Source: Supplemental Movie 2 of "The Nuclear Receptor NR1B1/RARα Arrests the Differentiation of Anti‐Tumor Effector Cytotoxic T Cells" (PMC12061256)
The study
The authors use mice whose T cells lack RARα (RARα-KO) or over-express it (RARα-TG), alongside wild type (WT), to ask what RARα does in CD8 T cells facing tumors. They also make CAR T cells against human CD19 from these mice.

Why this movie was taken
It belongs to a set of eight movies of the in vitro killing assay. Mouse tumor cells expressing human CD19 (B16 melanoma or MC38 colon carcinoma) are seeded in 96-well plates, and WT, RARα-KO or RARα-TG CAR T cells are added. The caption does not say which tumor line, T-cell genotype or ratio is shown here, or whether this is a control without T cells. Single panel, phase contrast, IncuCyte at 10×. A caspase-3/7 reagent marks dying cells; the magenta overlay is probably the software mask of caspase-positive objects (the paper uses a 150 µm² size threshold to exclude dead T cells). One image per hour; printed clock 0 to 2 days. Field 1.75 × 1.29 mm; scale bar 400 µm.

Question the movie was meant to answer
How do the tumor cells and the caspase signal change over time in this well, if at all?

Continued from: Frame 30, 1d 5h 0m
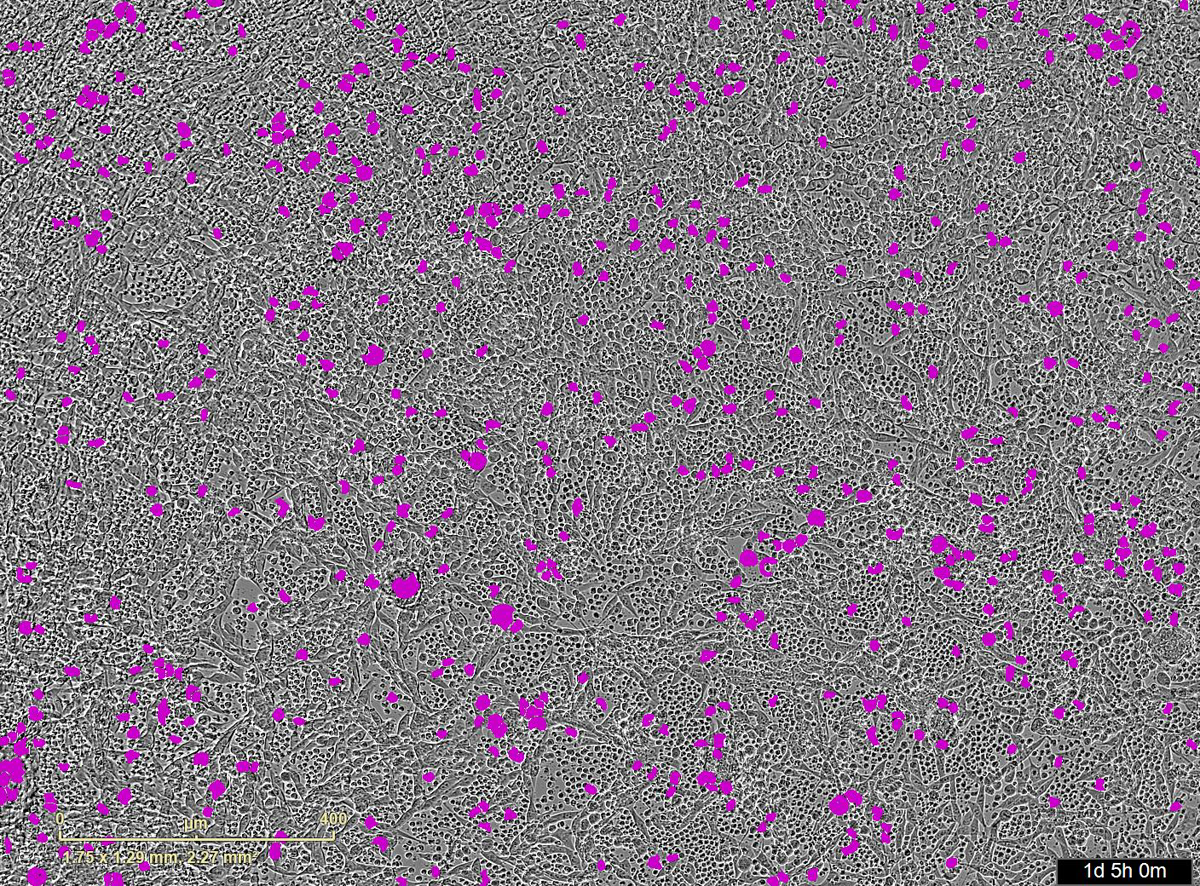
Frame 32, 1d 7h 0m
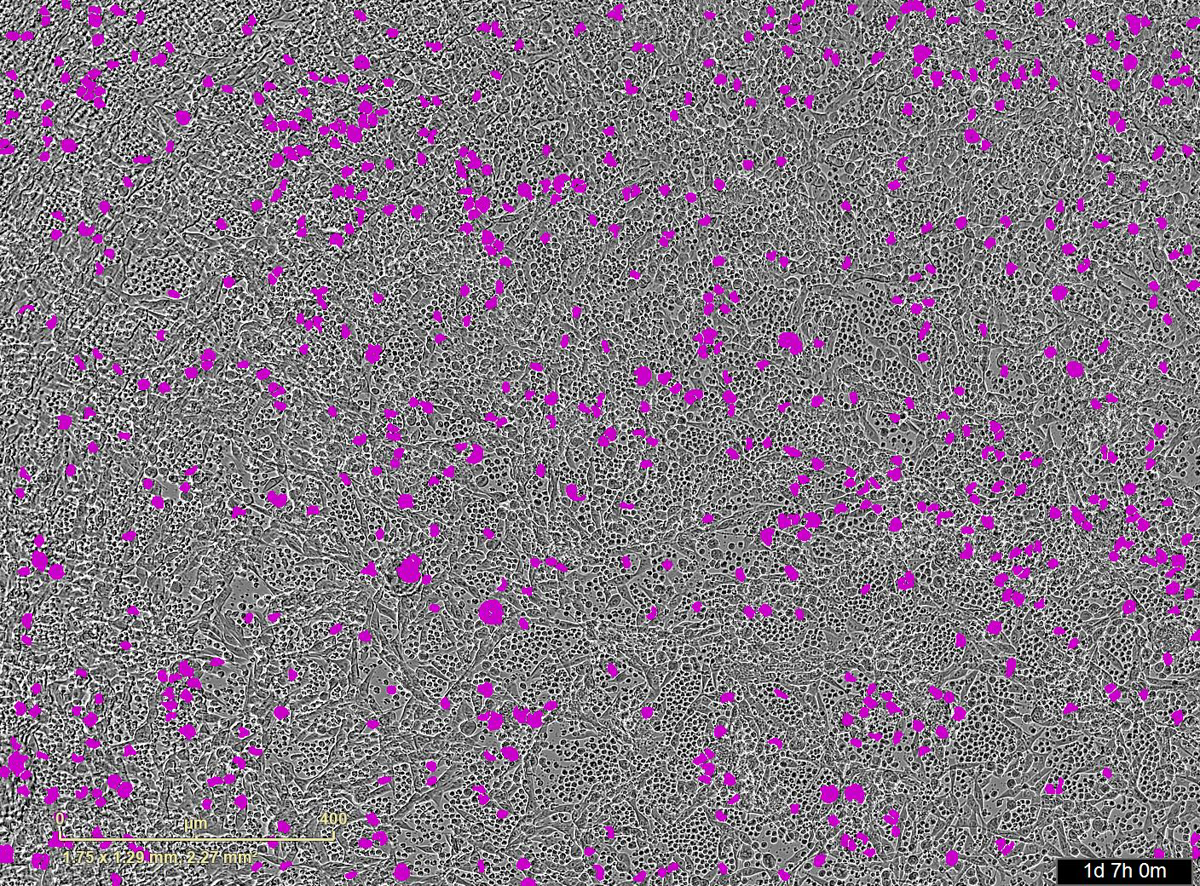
Caspase-driven death is still edging up: positive objects reach about 515, against 470 two hours ago. New deaths therefore still outnumber lost signal, although loose groups of small marks keep forming and dispersing. This could reflect local CAR T attack or T cells dying together.

Two large bodies among the spindle cells persist, one changing outline, as expected of attached corpses or dying clumps. Another gains an adjoining lobe by 30 hours and remains enlarged at 31, perhaps because a neighbour has died or the cell is blebbing. A different patch enlarges by 30 hours but leaves only scattered smaller marks there at 31, consistent with fragmentation or detachment. The ring that had broken open is no longer recognisable.

Spindle cells still run through the packed round cells, and gaps shift without widening overall. Visible death has yet to clear the tumor layer.

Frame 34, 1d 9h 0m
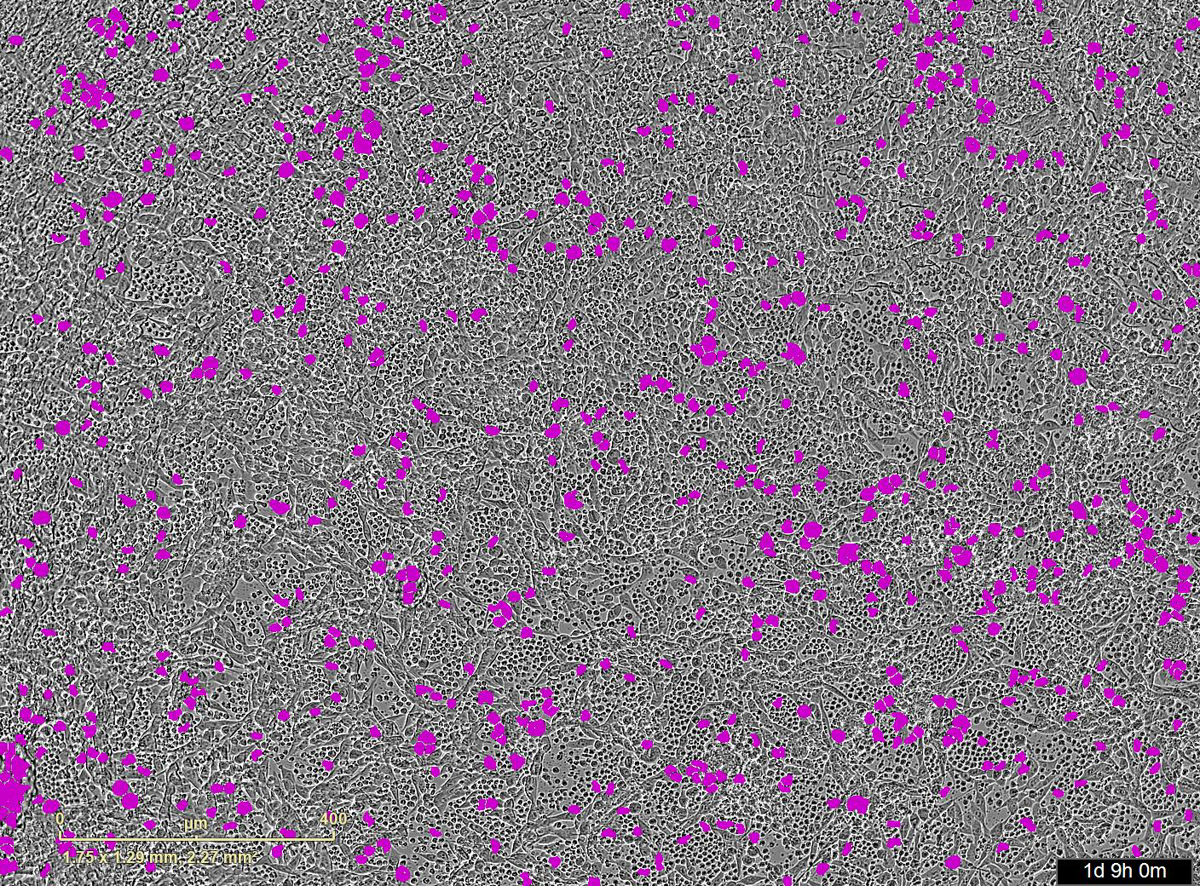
Caspase-driven death continues its slow climb, to about 540 positive objects from 515. One of the two long-lived signals among the spindle cells shrinks to an irregular remnant by 32 hours and a few pieces by 33, yet the dark clump that carries it stays whole and in place. The clump is therefore not being dismantled; caspase signal is fading or shifting among its cells. Its neighbour elongates and then splits into a cluster, which fits late apoptosis or separate cells of a clump. Elsewhere, a compact patch about 33 µm wide appears within the last hour, consistent with a newly dying tumor cell or a small clump.

Near one edge of the field, positive marks spread into a dense strip roughly 150 µm long by 32 hours, and it persists at 33. A raised mound of cells has occupied this spot since about 17 hours, so cells within an existing aggregate are probably turning positive together, through CAR T attack or poor survival in the crowded mound, rather than a dying aggregate drifting in.

Spindle cells still run between the packed round cells, without clear net loss of the tumor layer.

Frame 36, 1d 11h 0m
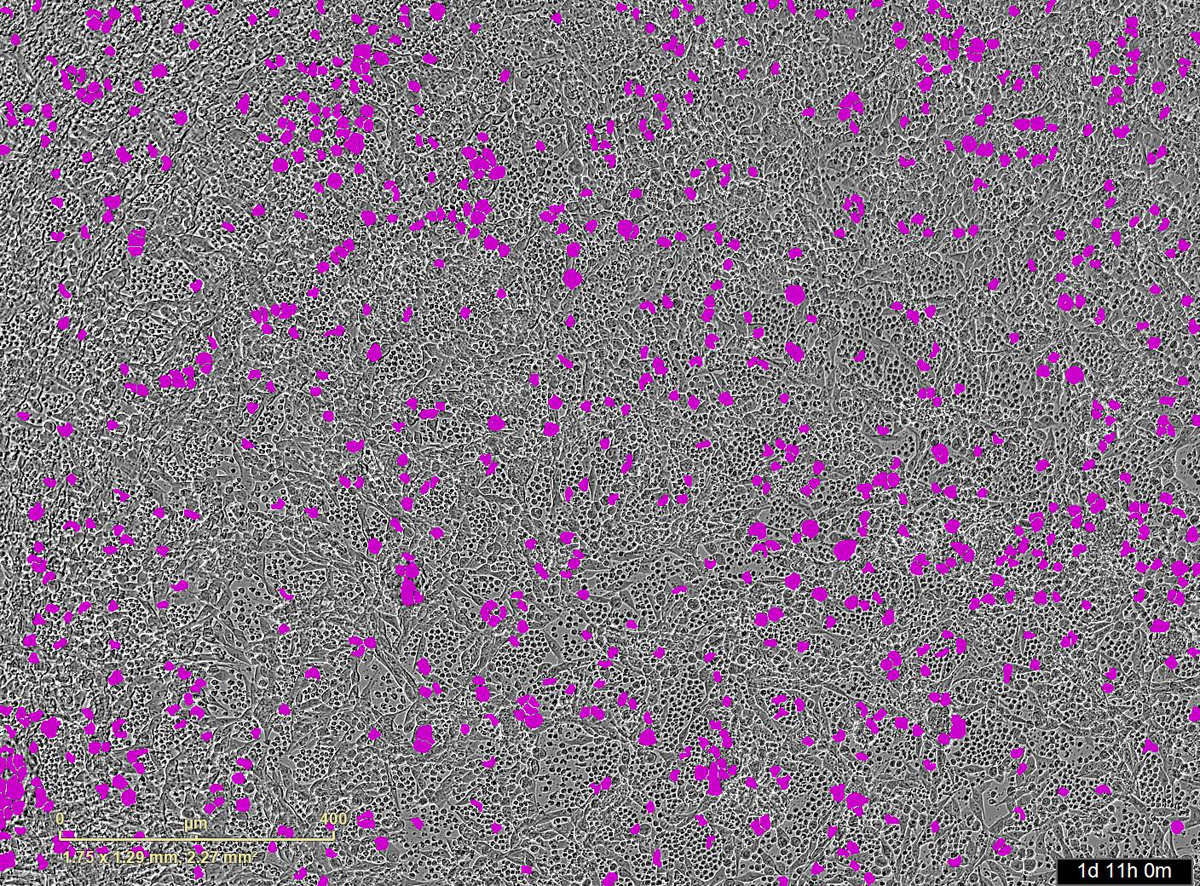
Caspase-driven death is still slowly rising, to about 570 positive objects from 540, while several tumor-sized deaths are now in a stable phase. Four compact bodies about 25-35 µm wide stay in almost the same places among the packed round cells. Three were already large at 33 hours; the fourth occupies the site of a smaller irregular mark and becomes large and round by 34 hours. This fits rounded tumor cells or tight clumps dying while still attached or trapped, before they fragment.

On the mound at the field edge, the dense signal persists through 34 hours, then becomes hollow and more scattered by 35, although it still covers about as much of the mound. Different cells of the aggregate are probably gaining and losing caspase signal, rather than the aggregate coming apart. Small marks have also become more crowded in two regions, which could reflect local CAR T attack or T-cell death.

Spindle cells still weave through the layer. A few bare patches look wider, but they are too small and local to show that the tumor population is losing ground.

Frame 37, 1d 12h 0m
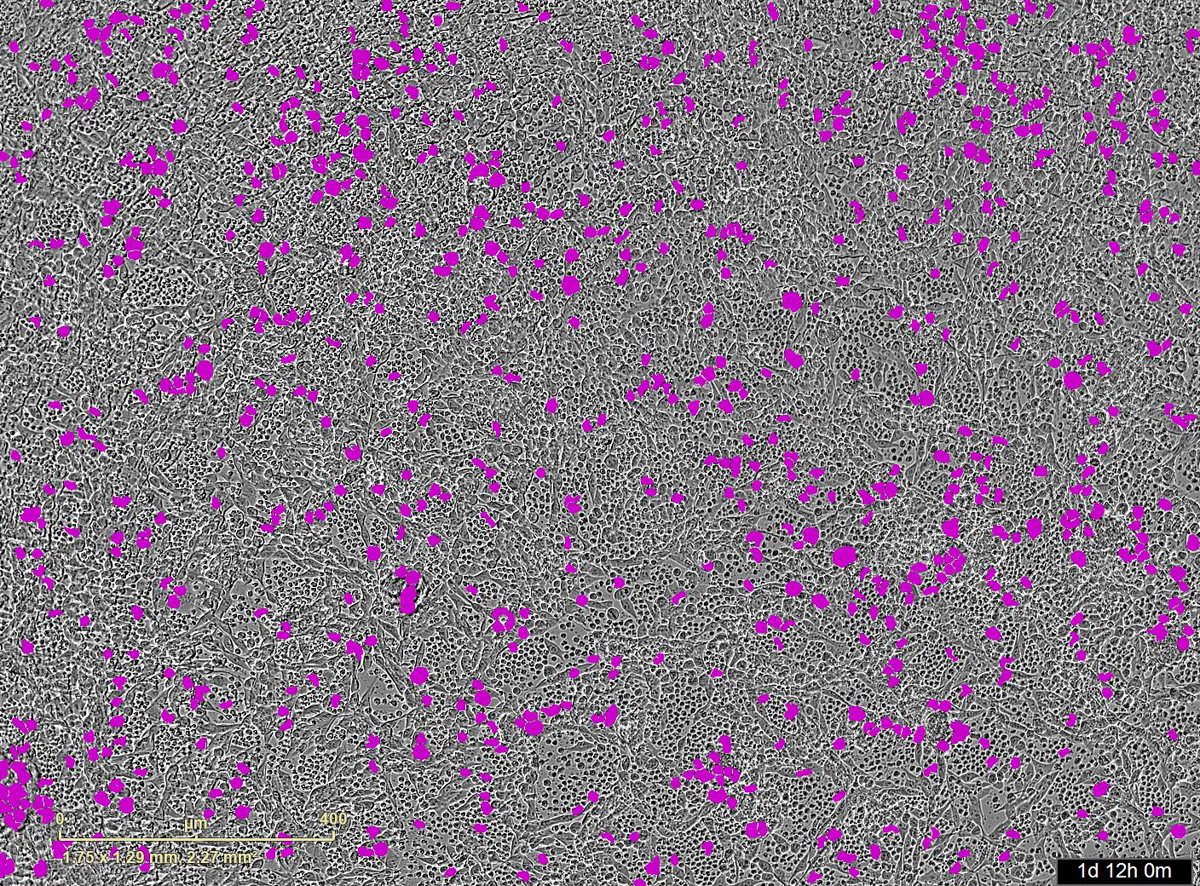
Caspase-driven death is steady over this hour, at roughly 560 positive objects, while larger dying bodies pass through different stages. Among the packed round cells, several compact bodies about 25-35 µm wide hold their places and outlines, so the stable phase noted at 35 hours continues. They are probably rounded tumor cells or tight clumps that have not yet broken up.

Other remains are coming apart. A compact body about 45 µm long, with small satellites, is replaced by a loose cluster of smaller pieces, as expected if an apoptotic clump separates. Nearby, a few marks give way to a tight rosette of small ones, which could be fragments or T cells dying around a target. The dying aggregate at the field edge remains hollow but has not dispersed further.

Spindle cells still run through the layer. One bare patch among them looks wider while another looks narrower, so survivors show no clear net loss.

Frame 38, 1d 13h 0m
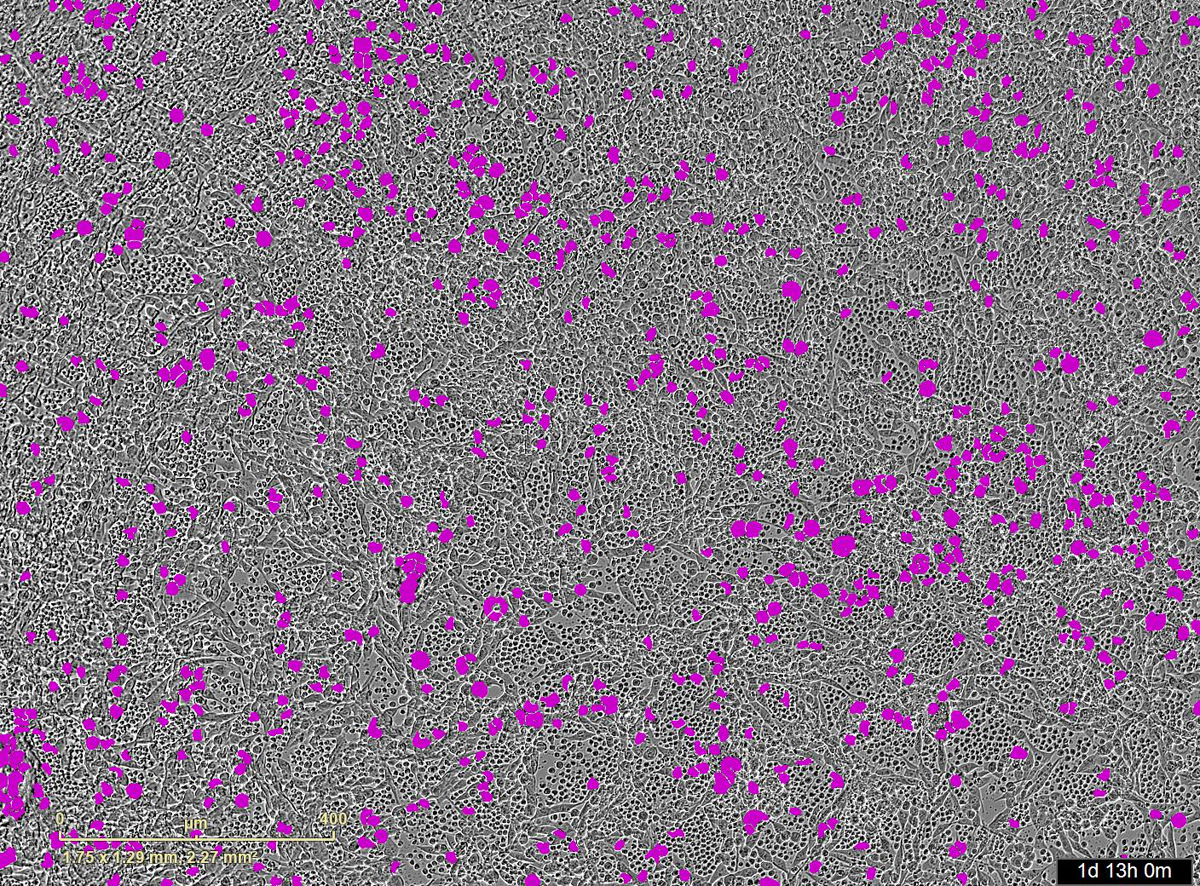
Caspase-driven death rises slightly, to about 600 positive objects. Several compact bodies keep their places among the packed round cells, including the largest, about 35 µm wide, so the stable phase of these probable tumor-cell or clump deaths continues.

Next to them, two irregular marks have given way to a touching pair of rounded bodies, each about 25 µm wide. They may be neighbouring tumor cells dying almost together, or daughters of a recent division, though small dying clumps remain possible. The tight rosette seen at 36 hours has loosened while a larger, partly hollow body appears beside it. Farther off, a loose cluster of small marks is replaced by a denser mass. Fragments do not regather into a cell, so these shifts suggest loose corpses or T cells clumping, or newly positive cells joining. Another hollow ring breaks into pieces, as late apoptotic remains do.

Spindle cells remain attached throughout, without clear net loss.

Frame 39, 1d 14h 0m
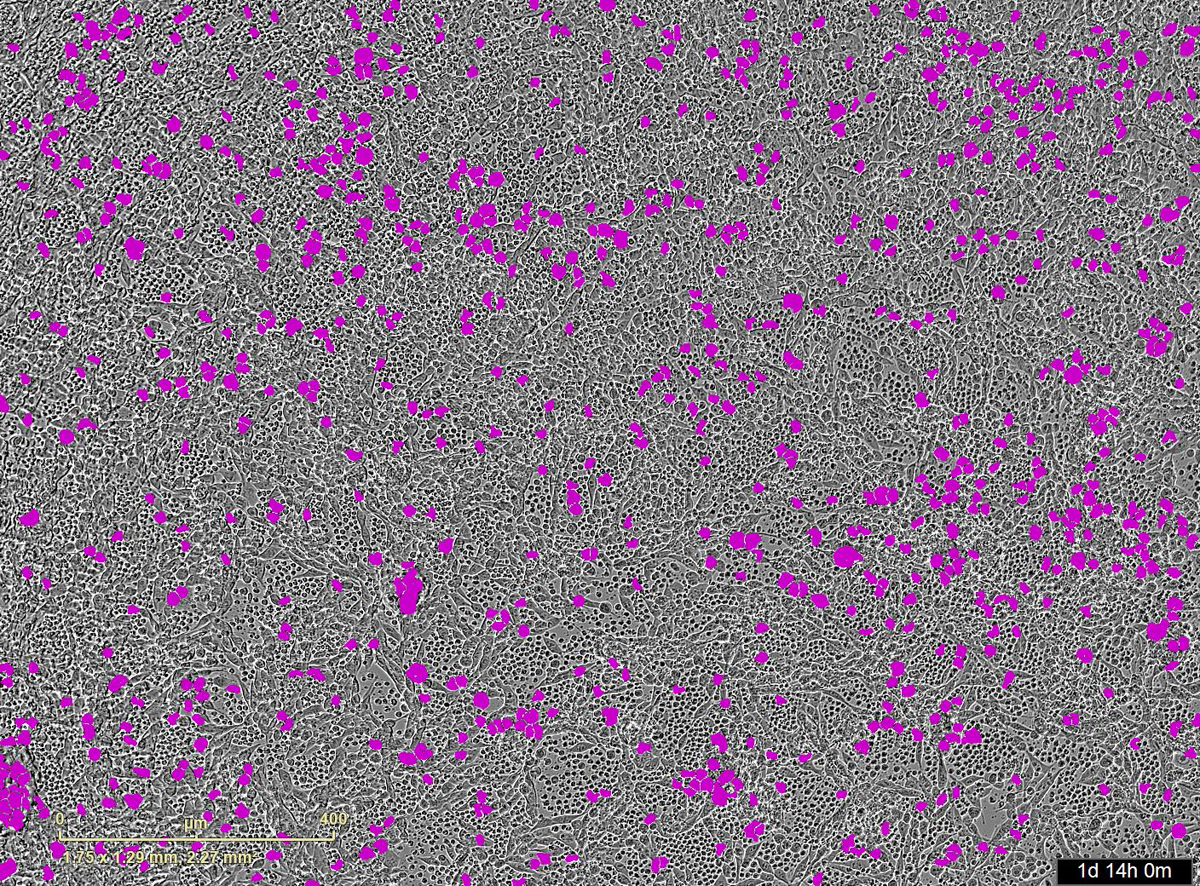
Caspase-driven death is unchanged within hourly scatter, at roughly 570-600 positive objects covering the same share of the field, while several large corpses move into late apoptosis. Near the field edge, a compact body about 30 µm wide has become a cluster of smaller pieces, as expected when caspases dismantle the cytoskeleton and an apoptotic cell or clump separates. A nearby body keeps its core but gains several satellites, which could be shed blebs or T cells dying around it.

Other deaths remain stable: the largest body, about 35 µm wide, still holds its place, and the touching pair beside it persists with a small extra piece. The partly hollow body near the former rosette is gone, leaving smaller marks, and the dense mass noted an hour ago has spread into a looser, partly ring-shaped group. That quick reversal favours a loose aggregate over one dying tumor cell.

Spindle cells still interlace between packed round cells, and the bare patches have not clearly widened, so the tumor layer again shows no clear net loss.

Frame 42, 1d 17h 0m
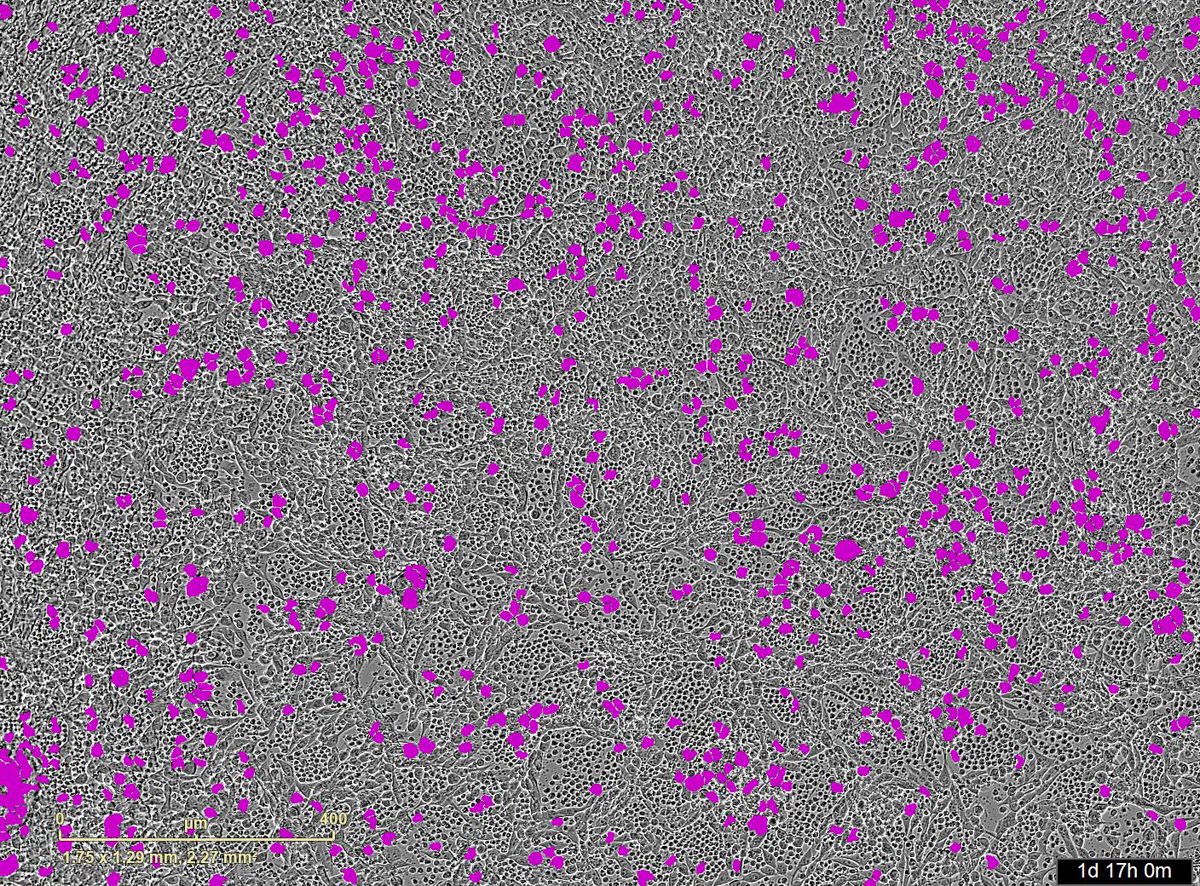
Caspase-driven death edges upward, to about 600 positive objects against 570 three hours ago. Most of the gain is in patches too large for a single T cell, from about 140 to 170, which fits more dying tumor cells or clumps, although neighbouring small deaths that touch would also register as one large patch.

Individual large deaths are at different stages. The largest body, about 35 µm wide, still holds its place, as does a smaller stable body among the packed cells. A nearby small mark becomes a rounded body about 25 µm wide by 39 hours and persists, as expected of a newly dying attached cell, while another body enlarges and gains adjoining pieces by 41. In contrast, a compact core with satellites becomes a row of small pieces within an hour and is then lost, consistent with apoptotic breakup or detachment.

The mound at the field edge is fuller of signal again, with more marks around it, as more of its cells turn positive. Spindle cells still weave through the layer, without clear net loss.

